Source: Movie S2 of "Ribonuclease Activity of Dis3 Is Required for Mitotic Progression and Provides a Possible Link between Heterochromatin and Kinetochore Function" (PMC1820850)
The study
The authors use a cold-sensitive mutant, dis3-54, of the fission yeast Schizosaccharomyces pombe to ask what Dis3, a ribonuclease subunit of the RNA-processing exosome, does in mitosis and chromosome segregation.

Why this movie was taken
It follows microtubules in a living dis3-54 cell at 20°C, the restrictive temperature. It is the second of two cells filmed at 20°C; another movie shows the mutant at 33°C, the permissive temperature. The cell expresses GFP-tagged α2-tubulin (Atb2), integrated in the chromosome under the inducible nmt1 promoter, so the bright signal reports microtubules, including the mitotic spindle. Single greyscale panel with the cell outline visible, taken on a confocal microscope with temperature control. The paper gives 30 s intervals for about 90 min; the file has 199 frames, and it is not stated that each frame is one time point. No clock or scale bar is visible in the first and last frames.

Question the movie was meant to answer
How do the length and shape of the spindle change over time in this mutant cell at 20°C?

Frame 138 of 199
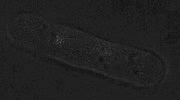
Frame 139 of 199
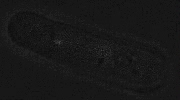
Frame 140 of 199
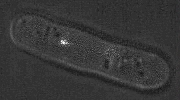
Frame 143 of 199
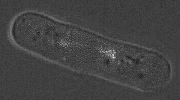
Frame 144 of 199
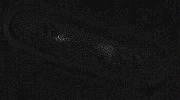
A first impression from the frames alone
The pole slides outward past a granule that stays put, as if only the pole tip advances. Seen: a large dark granule beside the granule-side half keeps nearly the same distance from the cell ends from about frame 138 to 199, while the neighbouring tubulin mass moves outward by several percent of cell length and ends among granules formerly beyond it. The granule is an internal landmark, so the late movement is unlikely to be cell drift. Inference: if the whole nuclear side were advancing as a broad front, flanking granules might be pushed ahead. A stationary granule and an advancing pole suggest a narrow protrusion of the nuclear envelope at the pole, or a pole region moving without the bulk of the nucleus. This would fit chromatin left behind, but nucleus and chromatin are unlabelled.

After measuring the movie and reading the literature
Pole moves outward past a side granule
In one arrested fission yeast cell, after the spindle broke down, one patch of microtubule signal crept about a tenth of the cell length outward past a nearly still granule beside its path; whether the nucleus followed cannot be seen.

What limits this report comes first. The claim concerns nuclear shape, but envelope, chromatin and poles are unlabelled and there are no depth sections. It rests on one cell, the only one of three filmed with a clear collapse and two persisting masses.

The cell keeps a spindle until about frame 137. Signal on the line between its ends then falls from 38% above the flanks to 0-5%, leaving two tubulin masses. The first reader noticed the granule-side mass sliding past a dark granule.

That observation holds. With frames registered on the outline, the mass moves from 21 to 37 px right of the cell centre, 9-10% of cell length. The granule beside it moves 3-4 px, a farther granule not at all and the opposite mass hardly. Their separation, which needs no registration, grows from 1 to 13 px. Pixel noise, which follows fluorescence rather than granule glare, gives 21 to 35 px. Two corrections: much of the shift before frame 172 is the mass losing its inner tail, and the granule cannot be followed securely across the focus jump near frame 139.

The interpretation cannot be decided. A still granule implies a narrow advance only if it lay in the way. It lies about 10 px to the side, and in the other 20°C cell a pole on an intact spindle passes a side granule in the same manner. So 1 of 2 other movies shows the arrangement without collapse.

Are granules directly ahead pushed? I first thought so, from one track. A seeded test gave outward movement in 3 of 7 bands, those at the mass's own position across the cell, and no movement in 4 of 7; a control beside the static opposite mass produced a false shift of about 10 px. Pushing is therefore not established. The unmoved bands, the granule-free centre that does not lengthen and dark spots behind the mass lean toward a narrow advance. But transmitted light blends depths, so those spots may lie over or under the nucleus.

I conclude that one pole region probably moved slowly outward past granules beside its path; a pole-led envelope protrusion remains possible, at about one in five. Force and mechanism are untested. The paper shows the collapsed masses in Fig. 1C but plots no length for this cell. The nearest work opened, PMC7814194, describes actin-driven displacement of the whole nucleus in arrested mutants; what is left as new is a one-sided advance in one cell.

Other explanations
1. Narrow envelope protrusion, or a pole leaving the bulk nucleus (0.25). For: granule-free central zone keeps its right limit near s = 15 while the mass reaches 37; band minimum behind the mass near the axis goes from +0.4 (150-160) to -1.7 (187-199), consistent with dark spots there; 4 of 7 bands ahead show no displacement. Against: transmitted light integrates depth, so spots may lie over or under the nucleus; fading tubulin also lowers that signal; the same lateral-granule arrangement occurs in S1 without collapse; no membrane marker.
2. Whole nuclear edge advancing broadly (0.1). For: apparent outward movement in 3 of 7 bands, control failed. Against: lateral granule nearly still, 4 of 7 bands still, central zone not extended.
3. Drift, gain, focus or granule glare (0.05). Against: fixed landmarks, noise map, registration-free separation. Tail loss does explain much of the shift before frame 172.
4. Actin-driven displacement of the whole nucleus, as in other arrested mutants: disfavoured, since the opposite mass does not move; actin untested.

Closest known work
Nearest: PMC7814194 (opened, passages): mitotically arrested fission yeast mutants displace the nucleus toward one cell end through actin. Same: shift toward an end during arrest. Differs: whole nucleus; here one mass moves and the other does not. Left as new: this one-sided advance after collapse in one dis3-54 cell.
PMC2953530 (opened, passages): poles separate without spindle microtubules, actin-dependently. Same: separation without a visible spindle. Differs: drug-treated, poles moving within the envelope.
PMC1993828 (opened, passages): envelope tethers around microtubule bundles whose ends lack anchored poles.
PMC6826280 (opened, passages): metaphase spindle collapse in peg1 mutants.
PMC8015250 (opened, passages): actin-cable nuclear movement; cites microtubule-dependent pole oscillation and envelope deformation.

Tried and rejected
Edge-mask centroids failed because of focus flips; outline-template registration used instead. Residual spindle after 140: mean 0-5%, at most about 1 SD of the flanks, against 8.8 SD at 120-124 with the same measure; a brief spur at 156-159 is possible.
Withdrawn from my first draft: that the mass pushes on-path granules over a broad band of 10-15 px. It came from one unseeded track (36.5 to 47). Seeded tracks support it in 3 of 7 bands, with end points at the edge of the search window (48), and reject it in 4 of 7; the static-side control also produced about 10 px. In Movie S1, granules ahead moved in one upper band (43 to 52.5), were back at 43-44 in the on-axis band, and were too faint to trust in the lower band.

